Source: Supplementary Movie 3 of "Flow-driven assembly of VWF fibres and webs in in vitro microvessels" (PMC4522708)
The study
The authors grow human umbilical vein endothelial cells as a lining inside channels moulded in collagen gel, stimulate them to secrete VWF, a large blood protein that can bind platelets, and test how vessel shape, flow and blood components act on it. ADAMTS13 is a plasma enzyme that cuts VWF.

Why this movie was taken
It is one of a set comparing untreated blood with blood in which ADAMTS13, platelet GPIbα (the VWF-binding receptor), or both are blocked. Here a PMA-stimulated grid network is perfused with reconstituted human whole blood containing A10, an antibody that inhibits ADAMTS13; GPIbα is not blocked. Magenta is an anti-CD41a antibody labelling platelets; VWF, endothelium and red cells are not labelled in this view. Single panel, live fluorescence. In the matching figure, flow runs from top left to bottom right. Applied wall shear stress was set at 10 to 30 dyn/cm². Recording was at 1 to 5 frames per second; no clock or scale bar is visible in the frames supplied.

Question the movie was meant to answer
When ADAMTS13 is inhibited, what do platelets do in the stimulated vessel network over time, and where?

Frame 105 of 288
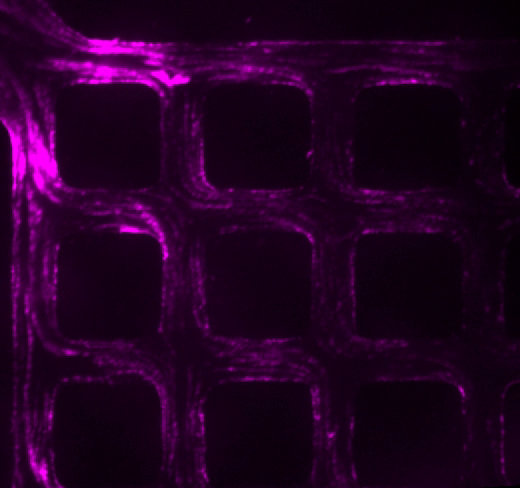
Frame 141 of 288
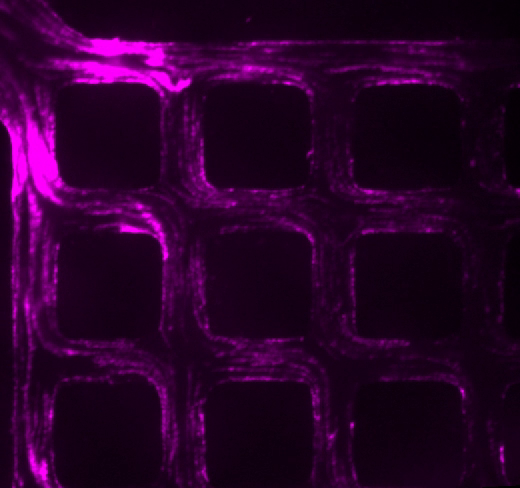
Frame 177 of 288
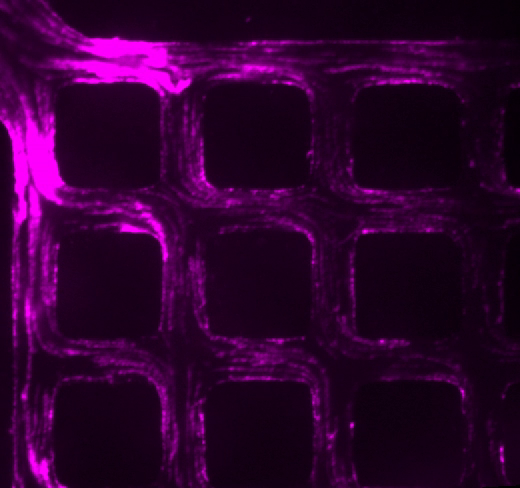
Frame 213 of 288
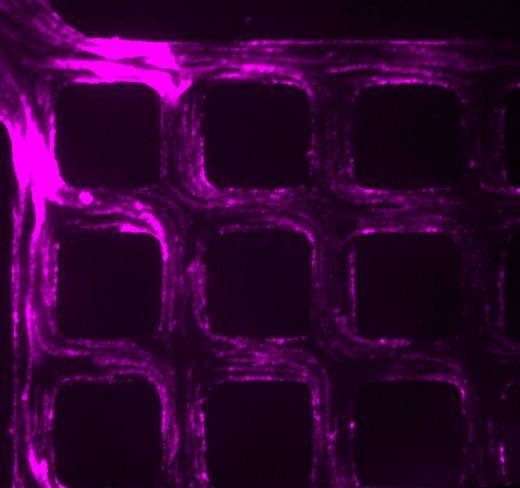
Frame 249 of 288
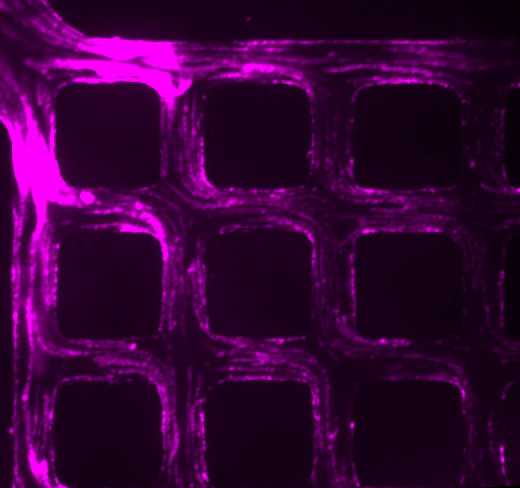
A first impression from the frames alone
Mass failures at separate inlet sites cluster in a short burst. The notes describe these failures separately: the outer-wall mass slips at 172 to 175, its tail is lost at 185, the pillar-side shoulder clears and a round cluster lodges at 188, and the filled gap on the other branch empties by 189. After a long quiet build-up, three sites on two branches yield within about five frames. Independent bond failure need not cluster this way. Possible causes are a pressure or flow pulse, or coupling through the flow, where growth or release of one mass changes the load on its neighbours. If coupled, the network would fail as a unit. Omitted frames in the file could also compress unrelated events together.

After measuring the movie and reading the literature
Platelet clumps slip and break in quick succession
In one blood-perfused model vessel network, platelet masses in both arms of the first fork slipped, reshaped and shed pieces one after another within 12 recorded images, but whether one failure caused the next, or they merely fell close together, cannot be told from this movie.

What cannot be decided comes first. No flow, pressure, raw timestamp or A10 replicate is available, so the cause of this burst is untested, and all of it rests on one event in one network.

The events themselves are real. Removing near-duplicates leaves 181 unique images among 288 frames. The burst at 172-189 covers 12 of them, about 12 s if Fig. 6e's time axis applies (inference). Duplication stretches time rather than compressing it.

The sequence starts on the left branch, where the outer-wall mass slides downstream at 172-175. On the upper branch a gap between bands fills, then empties at 181-183, not 189, while a bridge of material thickens just downstream. At 185 the displaced left tail vanishes in a single image, the largest loss in the movie. At 186-188 the neighbouring shoulder clears, and a round cluster appears at the next corner. For 3 of 4 losses a similar brightness appears nearby, so much of this looks like relocation of cohesive masses; identity of the material is inferred.

A network-wide jolt is not seen: four regions beyond the fork stay within their usual jitter at 172-191. Strands low in the left vessel did move at 178, and a slow pressure rise would be missed; the authors say inlet thrombi raised upstream pressure.

Clustering beyond chance is not secure. Nearly half of all lost pixels fall in ten steps, but after merging linked losses only 2 of 6 scan tests fall below 0.05, uncorrected and post hoc. Coupling between the arms fits 1 of 2 large upper-branch failures: the larger, at 93, was followed by no left-branch loss for 7 images. The left branch also slipped before the upper one emptied. The strict within-left-branch test is not significant either (p 0.11). The 'quiet build-up' contained failures at 93, 105 and 133.

The best reading is staged local failure of overgrown platelet-VWF masses (about 55%), against coincidence (about 35%); flow diversion between arms is possible (about 25%, overlapping). Failure of the network as a unit is not supported.

With ADAMTS13 active, losses were frequent and not clustered, yet both branches lost material together at 87-97 (Movie 1), so nothing here can be called specific to ADAMTS13 inhibition. Embolisation and thrombus-driven flow change are known; the paper reports accumulation, occlusion and few removals, not failure timing. The deciding test is flow in both arms with raw timestamps across replicates.

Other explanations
1. Coincidence of independent failures as several masses reach a critical size together: about 35%. For: 6-10 episodes only, 4 of 6 scan tests not below 0.05, both masses grow in parallel. Against: three starts within 4 images, two of them in adjacent B masses.
2. Pump or pressure pulse: about 20%. For: two branches affected within 12 images; lower B strands moved 0.27 px at 178 (95% level 0.18) with a raised window median (0.108 against 0.051); the A side vessel reached 0.117 px at 181 (95% level 0.121). Against: other regions still, failures staggered. The 0.38 px whole-field shift at 145 with 0 loss px is one event and may be stage movement, so it validates the shift measure but says little about flow pulses. A slow pressure rise or a sub-image pulse would be missed.
3. File compression of time: about 5%. Duplication is the opposite defect; 181 unique images fit the about 172 s A10 trace of Fig. 6e at about 1 s each (inference; the text says 10 min, so a reduced rate is not excluded).
4. Focus or display artefact: below 3%. Edges move and brightness is redistributed; saturation hides events inside the masses.
5. Round cluster came from upstream, not the shoulder: about 30%; its transit was not resolved.
These overlap, so they need not sum to 100%.

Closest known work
Nearest opened: PMC4522708 itself (same experiment; removal of thrombi, trapping of strands at forks, inlet obstruction with raised upstream pressure; no timing of failures). PMC6627598 (opened by passages): cycles of unstable adhesion and embolism in stenosed collagen channels, and the statement that thrombus growth makes flow vary even under constant flow; no linked branches. PMC9803713 (opened by passages): parallel tapered microchannels clogged by rigid particles under constant pressure; no linked release in the passages read. PMC11356079 (opened by passages, terms on detachment and redistribution found nothing relevant): clot accumulation in bifurcating microvessels. Abstract only: PMC10771506 (clot growth and embolisation alter local flow and force on the clot), PMC7596481 (occlusive thrombus growth and shrinkage). Left as new: only the description of one staggered sequence of slips and losses in the two arms of one fork. The searches match titles and abstracts only.

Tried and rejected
Phase correlation returned only 0.1 px for an imposed 0.5 px and was replaced by a gradient fit; that fit gives 1.1 px for 0.3 in the inlet region, so its 0.249 px there at 188 is not used either way. Lumen flicker as a flow proxy showed no clear change in either branch and is not a validated flow measure. A-B co-variation without the burst: p 0.0-0.095 (threshold 15), 0.0-0.08 (25), 0.0-0.175 (35); '0.0' means none of roughly 150 shifts, removing the burst joins distant times, and growth trends are shared, so it is only suggestive. The unsmoothed circular test gave 0.058 (A-B outer), 0.116 (A-B pillar side) and 0.110 within B, so even the within-branch link is not significant. Movie 1 A-B ratio is 1.03-1.17, too small to count. Small losses in Movies 2 and 4 (176 and 55 px) are concentrated in time but too few to use. A check was a failed script.

